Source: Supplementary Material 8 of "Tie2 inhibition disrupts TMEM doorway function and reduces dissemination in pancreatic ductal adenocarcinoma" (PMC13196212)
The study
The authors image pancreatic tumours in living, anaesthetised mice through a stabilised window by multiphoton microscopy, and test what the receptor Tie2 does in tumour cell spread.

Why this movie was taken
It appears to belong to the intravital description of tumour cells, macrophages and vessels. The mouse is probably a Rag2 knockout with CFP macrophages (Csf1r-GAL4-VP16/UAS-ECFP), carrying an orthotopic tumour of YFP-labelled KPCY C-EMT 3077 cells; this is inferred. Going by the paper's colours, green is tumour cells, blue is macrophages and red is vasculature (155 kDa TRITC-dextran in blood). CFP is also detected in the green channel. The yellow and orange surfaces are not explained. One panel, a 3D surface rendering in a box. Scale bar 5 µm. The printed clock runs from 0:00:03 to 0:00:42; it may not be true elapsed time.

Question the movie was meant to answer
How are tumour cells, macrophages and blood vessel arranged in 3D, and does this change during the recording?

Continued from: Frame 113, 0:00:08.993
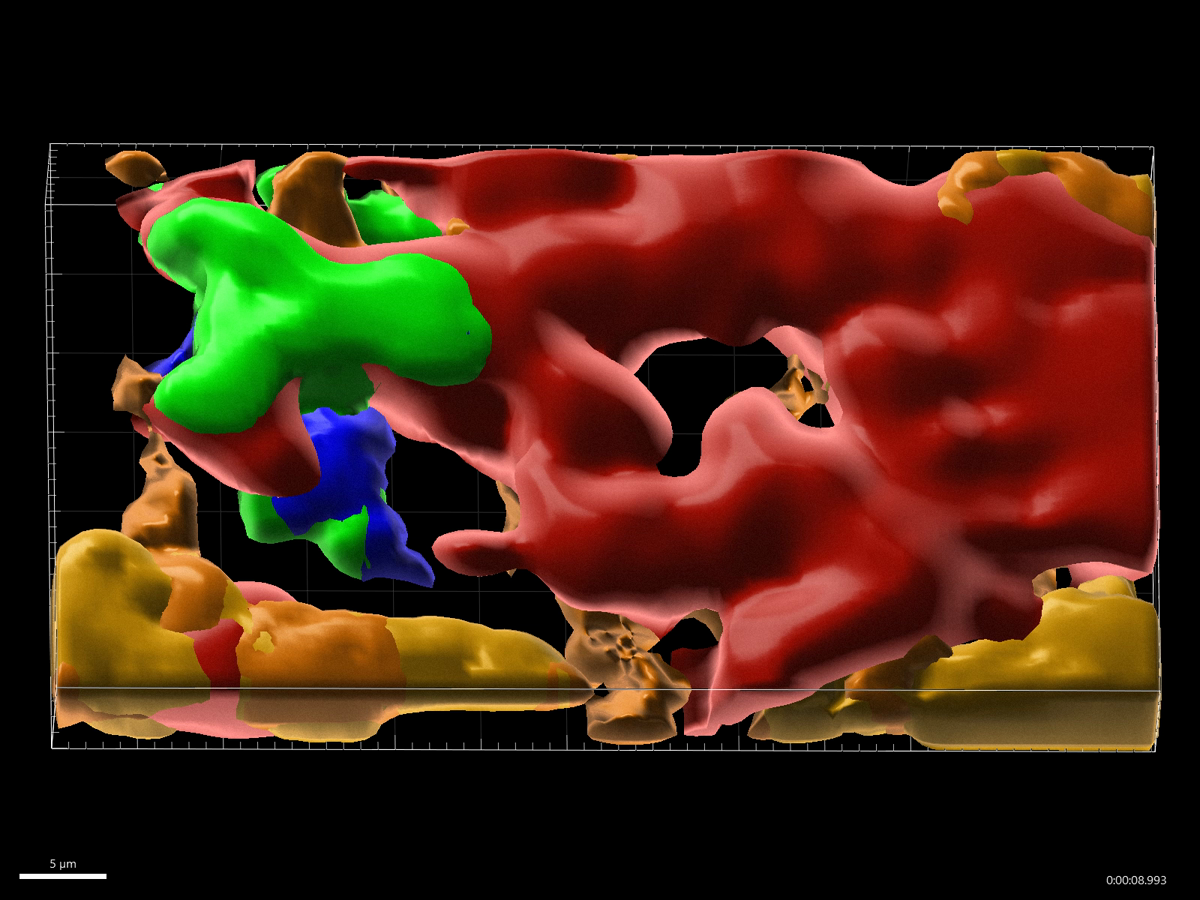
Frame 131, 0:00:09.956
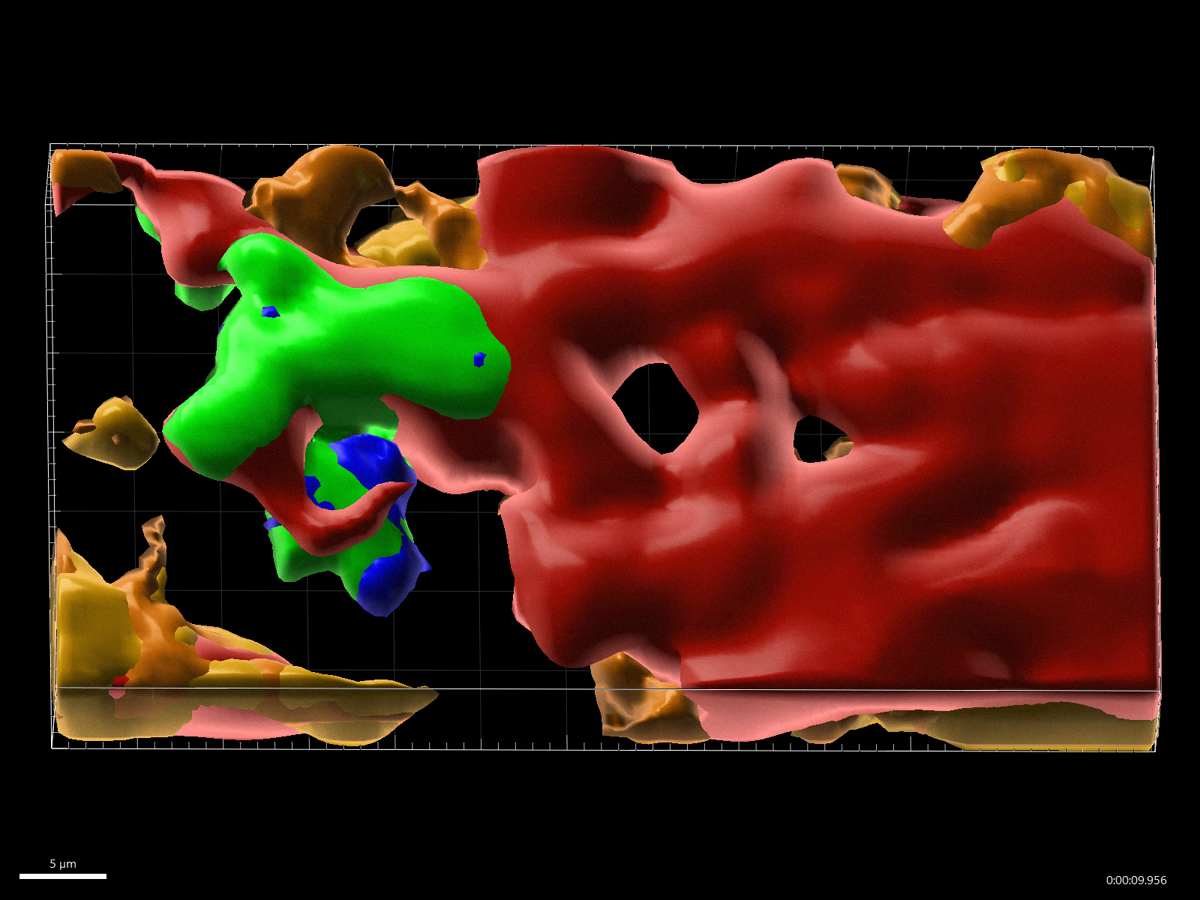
The blood space fills in again around the tumour cell and macrophages, in one step that then holds, so this is probably another reconstructed stack. Dextran bridges the 12 µm hole, leaving gaps of about 5 and 3.5 µm. That weakens my earlier idea of one wide tissue pillar; two thin pillars, cells excluding dextran, or signal near threshold now fit better. Dextran also covers the lower vessel margin where unidentified surface stood, while unidentified surface appears at the upper margin where dextran retreats. Such exchanges may be neighbouring structures shifting or voxels changing class.

The tumour body's tip and the mixed group both move about 2 µm in roughly the same direction, so drift probably explains the apparent advance. The rear fork is shallower, compatible with retraction or a redrawn surface. Much of the macrophage column now reads as tumour channel within a similar outline, pointing to CFP bleed-through or overlapping cells rather than replacement. A dextran strand again hooks across this group, so vessel contact there keeps fluctuating.

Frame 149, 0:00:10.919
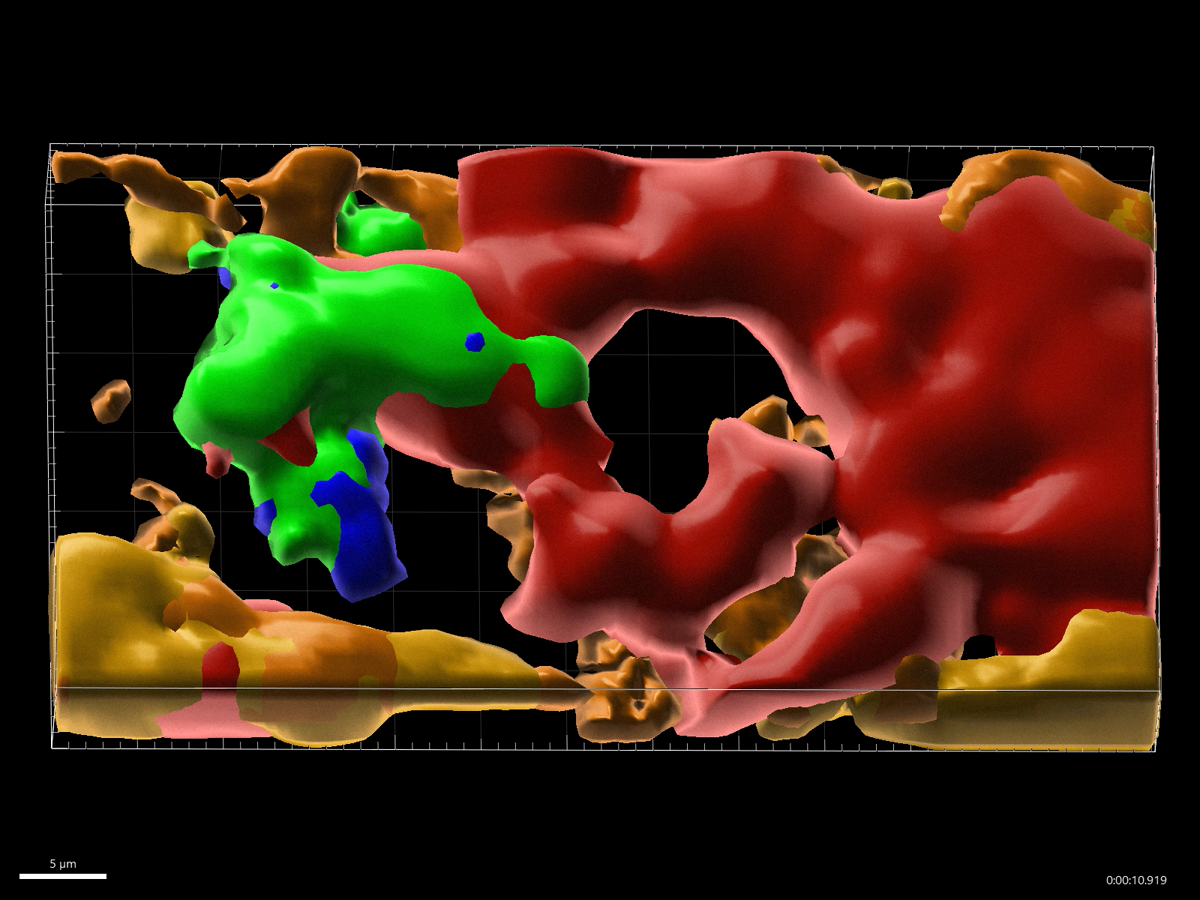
The tumour cell puts out a bulb-tipped extension past the macrophage at its tip as the blood space opens around it, in one step that then holds, so this is probably another stack. The tip reaches about 4.5 µm farther into the region of dextran loss, while the rear stays nearly in place, the macrophage speck behind the tip does not advance and the mixed group shifts the other way. Drift therefore cannot explain it. Nor does dextran loss simply uncover an existing tip: in the matching single plane, tumour signal beyond the speck roughly doubles over the previous stack. A protrusion, or a second body moving into that plane, fits better, but a hole rim is not proof of lumen entry.

The two gaps have merged into one about 14 µm wide where the 12 µm hole lay, which weakens my two-thin-pillars reading. Dextran there falls again to tissue level, so poor local filling is the simplest cause, perhaps with an obstacle. Unidentified surface takes over several dextran margins and part of a lost strand's course, so it may line the vessel or be reclassified signal.

The mixed group loses its overlying strand but keeps tumour and macrophage surfaces together; bleed-through still clouds that pairing.

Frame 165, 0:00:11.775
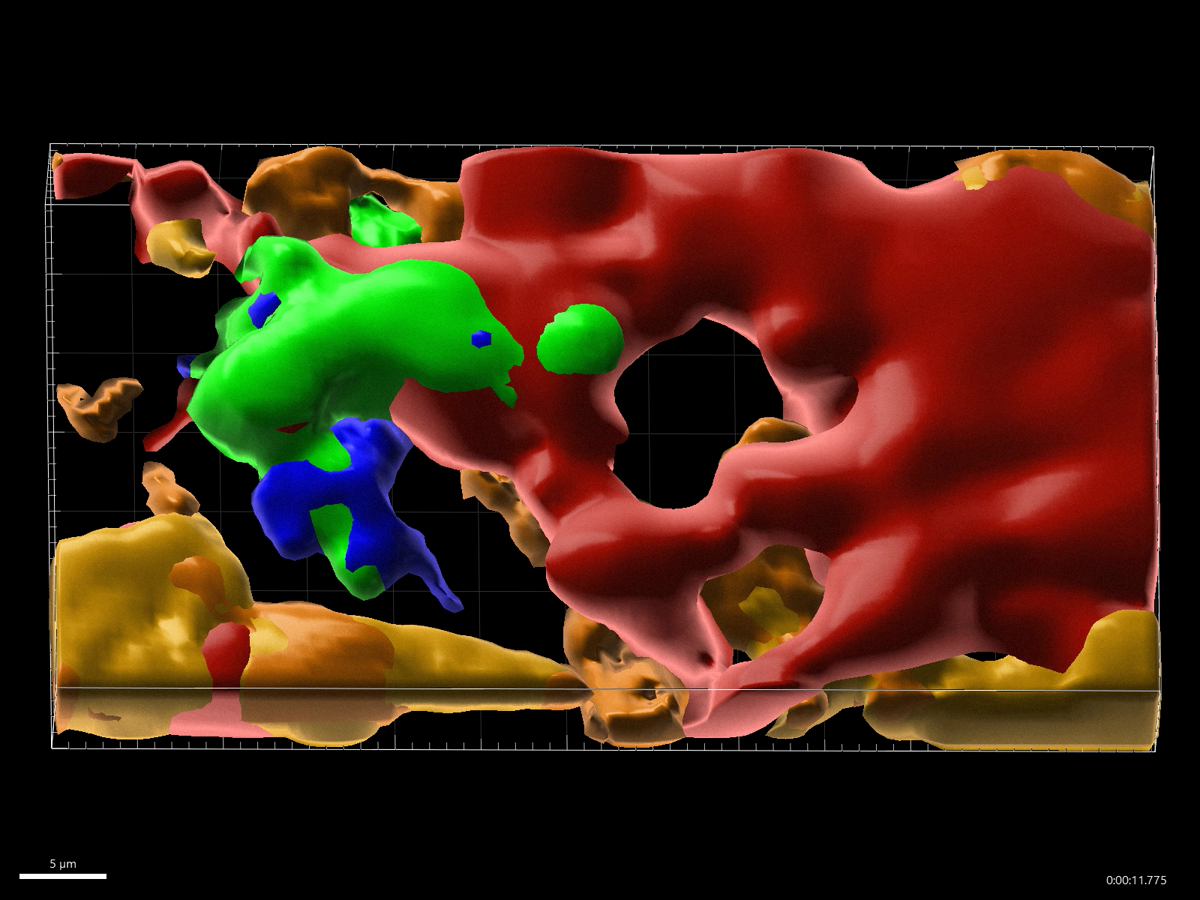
The tumour cell's bulb-tipped extension now reads as a separate body about 5 µm wide, while dextran closes in around it. This happens in one step that then holds, so it is probably another stack. The bulb moves about 2 µm along the vessel, against under 1 µm for nearby structures. It is small for a whole carcinoma cell, and a dextran-covered gap of only 1 µm lies between ragged facing edges. A neck hidden beneath dextran therefore seems likelier than a detached fragment. A tip embedded in the vessel would look like this, but so would depth blur, so intravasation remains unshown.

The mixed group now reads mostly as macrophage, still meeting the tumour body, with a new thin process about 3 µm beyond its old outline. Bleed-through could explain the class swap, but not the process, which may be a pseudopod.

The hole narrows from 14 to about 10 µm yet persists, favouring a lasting obstacle. Dextran replaces unidentified surface along one strand's course, suggesting variable filling or reclassification.

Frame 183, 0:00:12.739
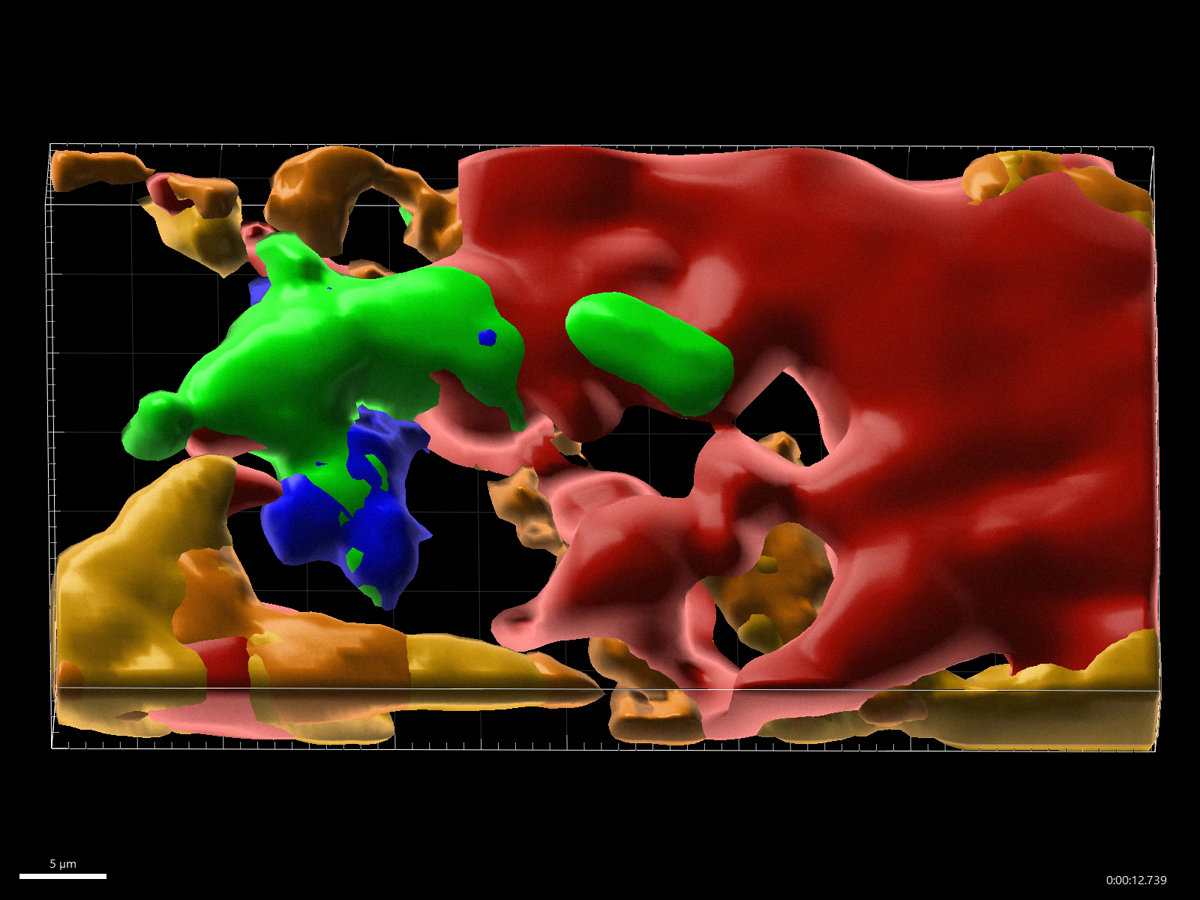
The body ahead of the tumour cell has lengthened along the blood space and separated from the main cell, in one step that then holds, so this is probably another stack. It is now a smooth rod about 10 µm long and 4 µm wide. Its far end lies about 6 µm farther on, and its gap from the main body has widened from 1 to about 2.5 µm, while the macrophage speck at the main tip barely moves. In the matching single plane, the faint tumour signal that joined bulb and main cell is gone, so the neck has thinned below detection or broken. The rod's area there roughly doubles. A detached fragment should not gain volume, so an elongating second cell is plausible, though a change of tilt could add area and neither its identity nor entry into the lumen is shown.

The main body gains a knob about 4 µm beyond its rear, which fits protrusion or merging with a neighbour more than steady forward migration. The macrophage's thin process is gone, so it was short-lived or redrawn, but macrophage–tumour contact persists.

A dextran strand now divides the former hole while the vessel edge nearer the tumour cell breaks open, favouring fluctuating filling or signal over one fixed obstacle.

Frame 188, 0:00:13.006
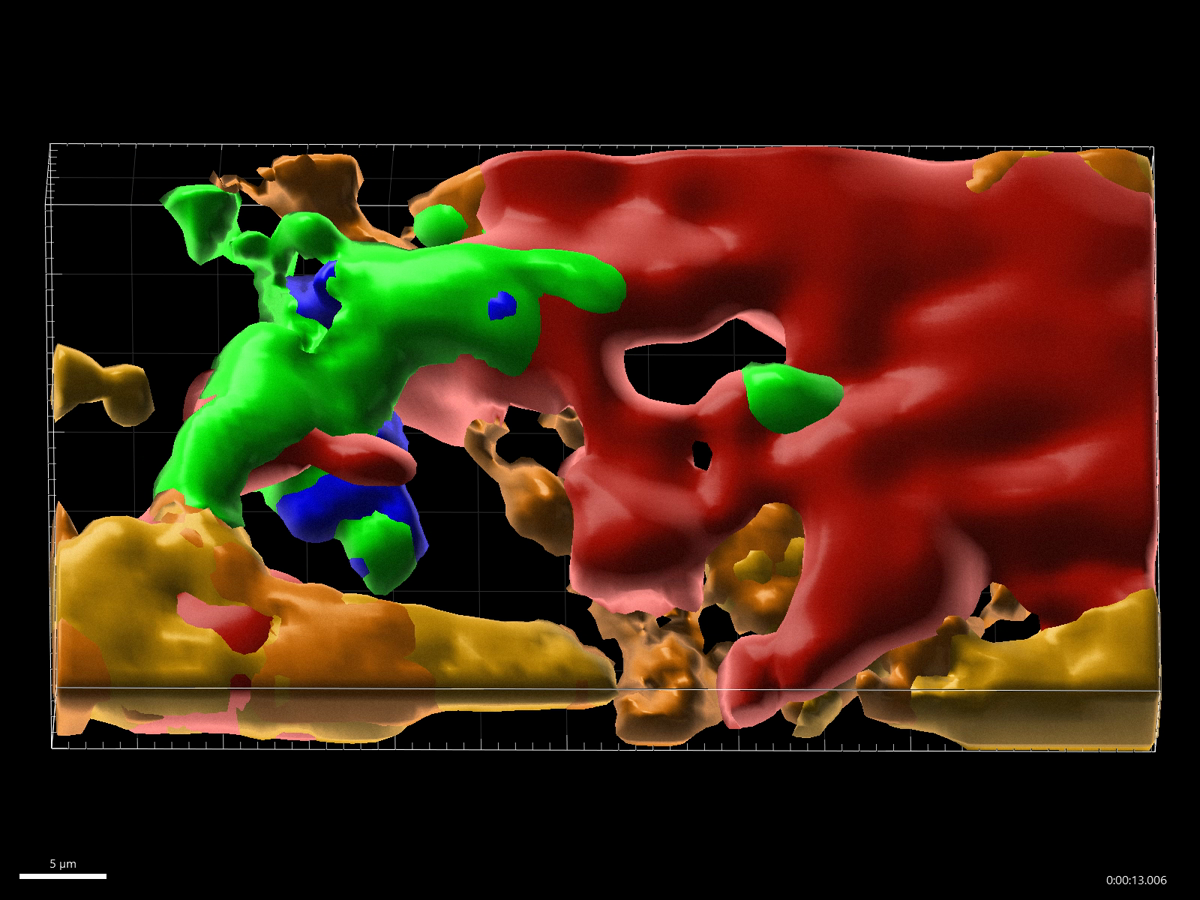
The tumour cell sends a finger about 6 µm beyond its former tip along the blood space, in one step that is probably a new stack. The macrophage speck on the same lobe moves only about 2 µm, mostly sideways to this, so drift cannot explain it. The finger ends where the separate rod began, while a body about 6 µm long lies just past the rod's far end. Roughly 7 µm of space between finger and body holds no tumour surface, and the matching single plane shows no tumour signal there either. Two objects therefore fit better than one process with a hidden middle: the rod has probably moved on about 8 µm, and the tumour group has put out a second protrusion behind it.

A 9 µm dextran gap opens largely where the rod lay. That fits a dextran-excluding space around the rod, inside or beside the lumen, or simply variable filling.

The main mass also extends a stout rear arm and ragged branches, so it is not moving in one clear direction. Macrophage surface shows in a notch between them, a possible second contact. Dextran again hooks across the mixed group, whose lower end turns to tumour channel, as bleed-through would allow.

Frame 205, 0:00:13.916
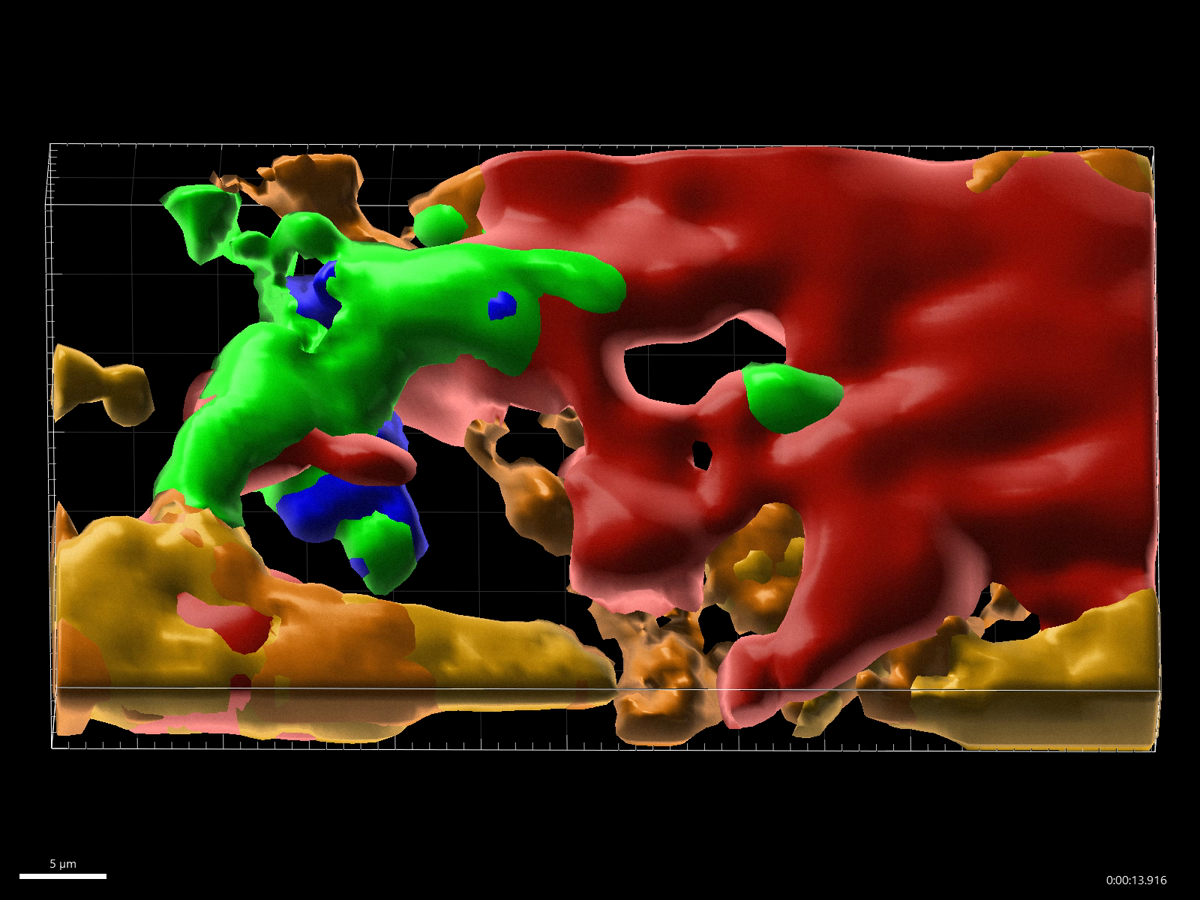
The tumour cell, macrophages and blood space did not visibly change over this interval. The finger, the separate body at the rim of the dextran gap and the macrophage surface in the rear notch all hold still, so this is probably the same reconstructed stack. It cannot show whether the finger is a stable protrusion.

The held view does bear on what the rear arm touches. Its end meets a broad unidentified surface in which patches of dextran surface lie almost flush. In the matching single plane, this region carries both tumour-channel and macrophage signal, with dextran little above tissue level. It is therefore probably a bed of tumour cells and macrophages outside the well-filled vessel, drawn in other classes because it was not selected, rather than a layer lining the vessel. The arm may reach toward these neighbours, but whether it is anchored there is a guess.

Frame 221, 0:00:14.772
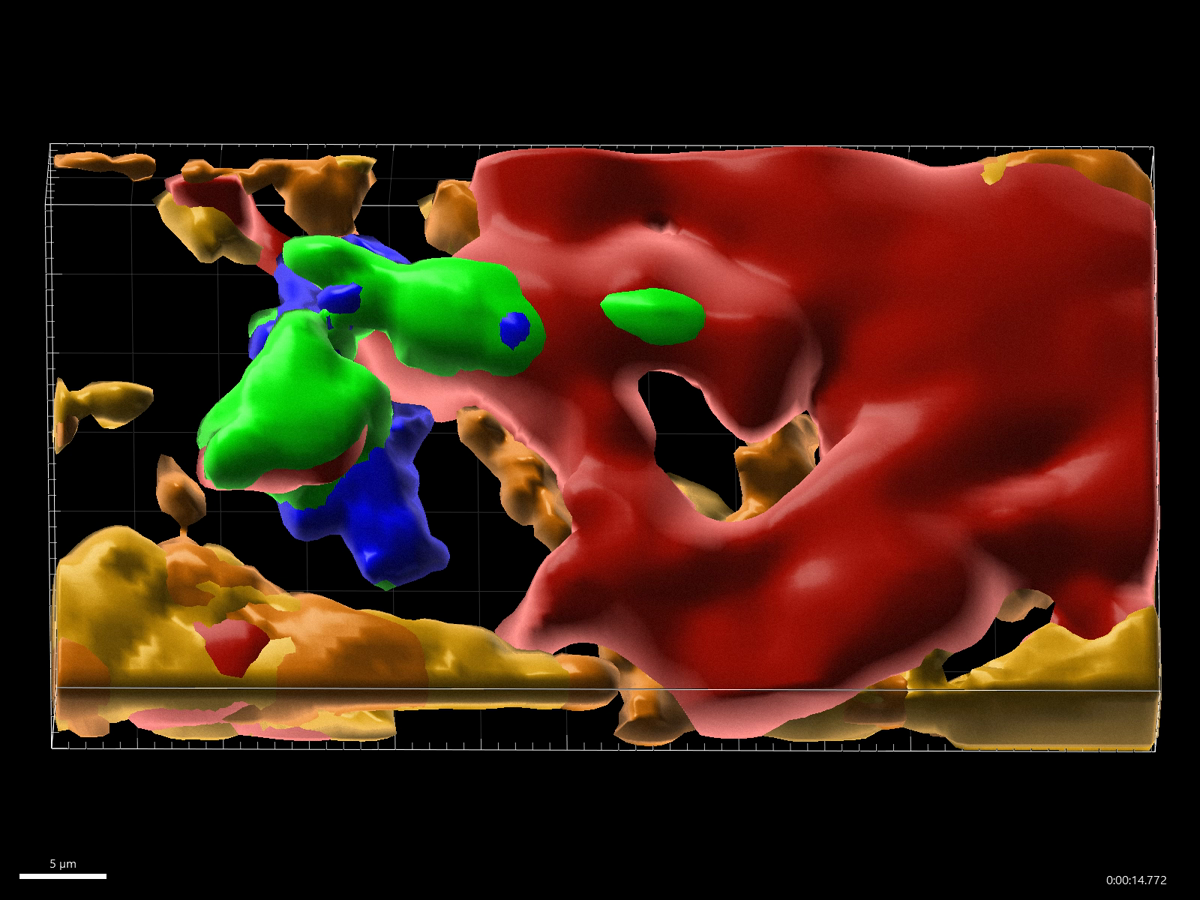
The tumour mass resolves into two lobes with macrophage surface between them and loses its finger, rear branches and the end of the rear arm, in one step that then holds, so this is probably a new stack. In the matching single plane, no tumour signal bridges the lobes, so they are probably two cells with macrophage between them. The leading tip returns to the old lobe edge, and the macrophage speck's roughly 1.5 µm shift matches drift in a distant surface.

A 6 µm separate body now overlaps the finger's former end, in dextran about 3 µm ahead, and a faint tumour-signal tail still runs back from it toward the tip in that plane. It is probably the end of the finger drawing away, while the body that lay farther along the vessel is no longer visible. Intravasation remains unshown.

The rear arm no longer meets the broad unidentified surface, so any anchoring was not lasting. Unidentified and dextran surfaces occupy former arm and branch positions, suggesting reclassification as well as retraction. The mixed group's lower end flips to macrophage in place, as bleed-through would allow. Dextran fills the old gap, but another opens beside it, so local filling remains unstable.

